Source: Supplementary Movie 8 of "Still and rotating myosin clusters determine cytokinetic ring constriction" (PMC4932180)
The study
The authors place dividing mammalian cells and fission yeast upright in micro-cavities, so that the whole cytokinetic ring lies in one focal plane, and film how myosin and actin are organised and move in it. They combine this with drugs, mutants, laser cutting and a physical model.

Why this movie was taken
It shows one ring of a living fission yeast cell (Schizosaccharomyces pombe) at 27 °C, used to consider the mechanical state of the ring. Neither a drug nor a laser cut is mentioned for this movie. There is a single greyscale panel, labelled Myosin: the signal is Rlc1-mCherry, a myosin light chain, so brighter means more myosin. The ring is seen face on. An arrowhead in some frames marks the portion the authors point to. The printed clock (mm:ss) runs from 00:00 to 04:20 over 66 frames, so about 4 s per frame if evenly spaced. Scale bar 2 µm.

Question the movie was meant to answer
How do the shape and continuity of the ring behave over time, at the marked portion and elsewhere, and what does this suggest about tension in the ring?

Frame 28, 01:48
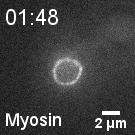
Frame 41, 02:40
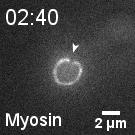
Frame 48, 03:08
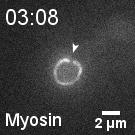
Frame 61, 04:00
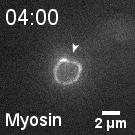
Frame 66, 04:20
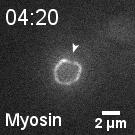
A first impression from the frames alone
Myosin piles up lastingly at only one of the two ends. Seen: from 02:12 the end on the original circle brightens and keeps more than about twice the ring's typical myosin, whereas the inner end brightens only briefly (about 02:44-03:04). The notes find the excess eventually larger than what the gap lost, so shortening of a parted end cannot supply it all. Established: type II myosins move toward actin barbed ends, and the source study is about still and rotating myosin clusters. Inference: one-sided build-up could reveal a local bias in actin polarity, or clusters travelling along the ring that stall at the interruption like traffic at a closed road. Preferential recruitment where the membrane anchor survives is a simpler alternative.

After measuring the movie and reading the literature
Myosin gathers at one end of broken ring
In the one fission yeast division ring seen to part at one spot, one of the two ends gained about one and a half times the normal myosin and kept it for two minutes while the other brightened only briefly; the cause is untested, and some intact rings show patches of similar strength.

The tests that would settle the cause, namely many breaks, actin and formin labels and bleaching of each end, cannot be run: there is one opening in one ring with one myosin channel. What follows separates what is seen from what is guessed.

Seen. A fission yeast division ring, viewed face on, dims at its upper right and parts. The first reader reported that myosin then builds up lastingly at only one end, and that is correct for this ring. The end on the original circle held 14.5% of ring myosin before and about 5 points more afterwards, against a block-to-block spread of 0.24, and no distant window changed comparably. The inner end reached 1.46 times the median in frames 43-48 and was back to 1.0 by the end. Saturation, repeated frames and the arrowhead do not explain it; radial width argues against focus. The size was overstated: the end averages 1.4-1.6 times the median, its peak reaching twice only in the last frames. The excess is about 2.4 times what the gap lost, so the missing strand alone cannot supply it.

Guessed. As the end first brightened, the neighbouring arc lost myosin, and one patch moved clockwise from there at about 0.95 um/min. Later the end compacts. Patch motion plus compaction is my preferred account, at about 45%. Several measurements go against it: the change sits exactly at the break; the blind streak search ranked the patch 299th; even-numbered frames keep a separate maximum until frame 52, so merging is unproven; and the neighbouring arc recovered while the end kept its excess.

Stalled traffic or actin polarity stays possible but unsupported: flow direction is not significant (p 0.42 and 0.78), and a ~1 s recovery half-time makes a queue of the same motors unlikely. Surviving anchors and overlap of the loose strand also remain open.

Lopsided myosin is not special to broken rings, though not universal: 2 of 3 intact rings measured reach about 1.4-1.7 times the median for minutes, one never exceeds 1.31. Supplementary Fig. 9b shows two clusters meeting and staying together. None of five other movies showed another break in the frames viewed.

The paper uses this movie only to say both free ends fluctuate. The nearest paper opened is PMC9618044, on hierarchical aggregation and gaps in rings lacking turnover. What is left as new is the unequal ends of one break in a living ring: a real, unreported detail, best read as a new case of a known kind.

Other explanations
1. Stalled clockwise traffic or local actin-polarity bias: about 20%. For: 1 patch moves to the dense end; the inner end's 48-deg patch fades as a bright spot appears near 18-33 deg then 12-15 deg. Against: space-time asymmetry not significant (p 0.42 whole movie, 0.78 after opening); a spot at 0-6 deg already existed from frame 31, so the departing patch is doubtful; no actin or formin channel; the dip partly refills (0.2 to 0.7 of median); ~1 s exchange argues against queuing of the same molecules.
2. More recruitment or retention where the membrane anchor survives: about 22%. For: the excess is 2.4 times the gap loss and the end stays on the circle. Against: nothing marks the anchor; total signal is flat and other arcs fall, which redistribution explains equally well. Untested.
3. Fold or overlap of the detached strand in projection, or focus: about 11%. For: the strand moved inward and the late peak compacts. Against focus as sole cause: radial width at the end stays 3.9-4.25 px. Overlap along the optical axis cannot be excluded.
4. Noise, saturation or bleaching: under 2%.
5. Shortening of the missing strand alone: not sufficient, since the excess is larger than the gap lost.

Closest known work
PMC9618044 (opened, passages), nearest: in S. japonicus cell ghosts without turnover, dense regions narrow and gain myosin, deficits widen into gaps, aggregates merge hierarchically, and simulated rings fracture. Same: myosin concentrating beside a bare gap. Differs: no turnover, tens of minutes, no comparison of the two ends of one break in the passages read; there aggregation precedes fracture, here the dip precedes the pile-up. Left as new: unequal myosin at the two ends of one spontaneous break in a living S. pombe ring (n = 1).
PMC4932180 (source, opened): same movie; fluctuating ends, and in intact rings moving, meeting and lasting clusters; does not report unequal ends in what was read.
PMC5077295 (opened, passages): actin bundles carrying Rlc1 are expelled from contracting rings, including in S. pombe. Same: part of the ring leaves the circle. Differs: no end-to-end myosin asymmetry in the passages read.
PMC5584170 (not opened; abstract): ring components cluster without actin polymerisation in S. japonicus. PMC11433389 (not opened; abstract opening only).

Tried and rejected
Net rotation by space-time correlation: no significant direction. Blind search for moving streaks: the patch ranked 299th; the score penalises a track ending in a bright place and no planted-streak control was run, so this null is weak but counts against the patch account. Focus change: radial width flat. Arrowhead, saturation, duplicated frames: excluded. A first profile without local background gave over 2x and was replaced (a check versus). Movie 4 as control: black-clipped display makes ratios meaningless. Latrunculin Movie 9 viewed only. Not possible here: bleaching one end, actin or formin channel, repeated openings.

